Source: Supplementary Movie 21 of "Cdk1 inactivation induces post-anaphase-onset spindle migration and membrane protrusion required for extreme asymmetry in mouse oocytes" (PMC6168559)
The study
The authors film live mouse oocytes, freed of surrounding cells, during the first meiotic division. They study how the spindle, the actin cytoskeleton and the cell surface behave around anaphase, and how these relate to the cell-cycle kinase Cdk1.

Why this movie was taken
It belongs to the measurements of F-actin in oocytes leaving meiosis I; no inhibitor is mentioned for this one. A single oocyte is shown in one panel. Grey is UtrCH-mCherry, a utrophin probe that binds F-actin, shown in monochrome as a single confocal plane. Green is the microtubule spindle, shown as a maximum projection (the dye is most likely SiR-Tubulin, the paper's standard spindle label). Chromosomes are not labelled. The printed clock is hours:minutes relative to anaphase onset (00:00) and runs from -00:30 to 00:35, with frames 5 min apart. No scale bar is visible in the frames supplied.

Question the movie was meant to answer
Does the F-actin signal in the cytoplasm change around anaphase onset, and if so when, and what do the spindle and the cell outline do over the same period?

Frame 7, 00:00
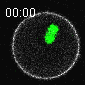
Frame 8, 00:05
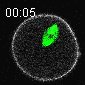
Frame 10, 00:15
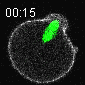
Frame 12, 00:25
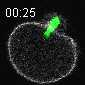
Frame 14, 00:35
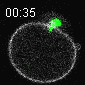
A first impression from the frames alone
Cytoplasmic F-actin probe rises at anaphase onset while the remote cortex dims, and both partly reverse by 00:35. Seen: mean cytoplasmic UtrCH is steady at metaphase, barely raised at -00:05, about a third up at 00:00, about half up from 00:05 to 00:25, then down to about a third up at 00:35. Over the same period the cortex away from the spindle dims by about a quarter and later partly recovers. Opposite signs argue against a simple gain change or bleaching. Established: Cdk1 activity falls around this transition, and later work reports a rise in control oocytes. Inference: loss of Cdk1 activity may release cytoplasmic actin assembly while weakening the cortex, or move actin or free probe between the two pools. The less expected part is the partial reversal during cytokinesis, which makes it a pulse rather than a step.

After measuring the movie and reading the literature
Egg surface actin label fades at division
As a mouse egg cell divides, an actin-binding label brightens briefly in the cell interior, which was already published, while it fades by about a fifth to a third over the surface away from the division site in all three untreated cells measured, which we did not find reported.

Around the first meiotic anaphase, the F-actin probe in this mouse oocyte dims at the cortex as it brightens in the cytoplasm. The tests that would show filament change itself (inert second colour, phalloidin, whole volumes) cannot be run on these movies, and the test I added, probe balance, failed in 2 of 5 oocytes. The claim kept is therefore about probe, not filaments.

Seen in Movie 21: cytoplasm steady to -00:10, about 50% brighter from 00:10 to 00:25, about 30% above baseline at 00:35. Cortex away from the spindle falls 26-32% and partly recovers. Pixel values follow Poisson counts and rim width is constant; synthetic oocytes with rising cytoplasm show no false dimming. A focus shift is not excluded in a single plane.

It repeats. Remote cortex dims in 5 of 5 oocytes with active actin: three untreated (Movies 21, 6, 25), one with flavopiridol (22) and one with CK666 (24). In the three untreated it partly recovers. In the one cytochalasin D oocyte (23) neither change occurs.

Does the cortex feed the cytoplasm? With a fixed probe pool, mean cytoplasmic brightness should rise only if probe arrives from elsewhere (inference). Gain against loss is 65/81 in Movie 21, 191/200 in Movie 22 and 26/39 in Movie 6, but 18/95 in Movie 24 and 14/67 in Movie 25. In Movie 25 the cytoplasm is back to baseline by 00:20 with the cortex still at its lowest. Loss is always at least as large as gain, so the cortex could be a donor, but simple exchange is not general; the bright protrusion, which I did not add in, is a likely second destination. Cause is untested: Cdk1 loss is suggested by the paper and one flavopiridol oocyte.

The source paper already plots the cytoplasmic pulse and its decline and calls it a transient spike (Fig. 4a, Supplementary Fig. 11a). It does not plot remote cortex over time in anything I read; Supplementary Fig. 7 normalises to those sites. The dimming is visible without comment in Fig. 4e and Supplementary Fig. 4a; Fig. 4b and Supplementary Fig. 11b do not show it by eye. I found no paper reporting it, in limited open-literature searches.

Next test: remote and cytoplasmic phalloidin at fixed times, and whole-volume UtrCH with an inert colour, with and without formin inhibitor. Unchanged remote phalloidin would refute cortical actin loss.

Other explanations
1. Polymerisation in cytoplasm draws probe off an unchanged cortex (closest to the paper). For: SMI-FH2 and cytochalasin D stop the spike (Figs 4f, 5a). Against: cortical loss far exceeds gain in Movies 24 and 25, and outlasts it in Movie 25. 0.2.
2. Probe moves from remote cortex to the protrusion cortex and furrow. For: protrusion brightens strongly in Movies 6, 25 and 22; would explain the failed balances. Against: not measured; the flavopiridol cortex dims by 10 min, before the strong cap is seen. 0.3, and compatible with the best explanation.
3. Cortical release of free probe only, no new cytoplasmic filaments. For: balance in Movies 21, 22; no consistent added texture. Against: formin inhibitor blocks the spike. 0.1.
4. Gain, bleaching, focus or shape artefact. Against: opposite signs, recovery in 3 of 3 untreated, constant rim width, cytochalasin D, synthetic test. A focus shift in a single plane is not excluded. 0.07.
5. New probe translation. Against: rise too fast and reversing. 0.03.

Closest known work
Nearest: PMC6168559 (source; opened): same cytoplasmic spike and Cdk1 link. Left as new: the time course of remote-cortex loss (5 of 5) and its comparison with cytoplasmic gain.
PMC7341875 (passages read): same group, same cytoplasmic rise for over 30 min; cortical thickness only just before anaphase and normalised to remote cortex.
PMC7125192 (passages read): Arp2/3 cortical thickening lowers tension in mouse meiosis I before anaphase; no anaphase loss in passages read.
PMC8448345 (passages read): meiosis II cortical F-actin versus distance to chromatin, normalised profiles; does not address a global level change.
PMC3832532 (passages read): starfish; surface tension and actin redistributed along the surface around polar body bulging; no cortex-to-cytoplasm exchange.
PMC5636809 (abstract only): Cdk1 loss drives a contraction wave in starfish oocytes.
PMC8490981 (abstract only): cortex lost from poles in mitotic anaphase; a similar kind of event in other cells.
The paper's reference 3 on F-actin around anaphase was not opened and could hold the cortical result.

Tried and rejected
One-for-one transfer as a general rule: rejected (fails in Movies 24 and 25). Movie 25 cytoplasm is about 80% zero pixels, so its gain may be underestimated by the display floor; the timing mismatch stands. Anticorrelation is strong in Movie 21 (-0.96) and Movie 22 (-0.89), weak in Movie 6 (-0.51) and absent in Movie 24 (-0.14). Sum falls in Movie 24 (520 -> 442 -> 414) and late in Movie 22 (719 -> 573). Movie 22 cortex is about 10% saturated before the drug and only 2 sectors were usable. Whole-plane sum in Movie 21 rises about 35% at 00:20; a plane over-weights cytoplasm and includes the protrusion, so it is not a conservation test, but it does not support one. First subtraction exaggerated dimming in Movie 21 (-30 vs -26%) and Movie 6 (-26 vs -19%). First sector script gave NaNs, replaced. Cytochalasin D cortex rose slightly (+17 to 23%, low signal). Neighbour-oocyte corners: unusable as a gain control. Texture: no consistent change.

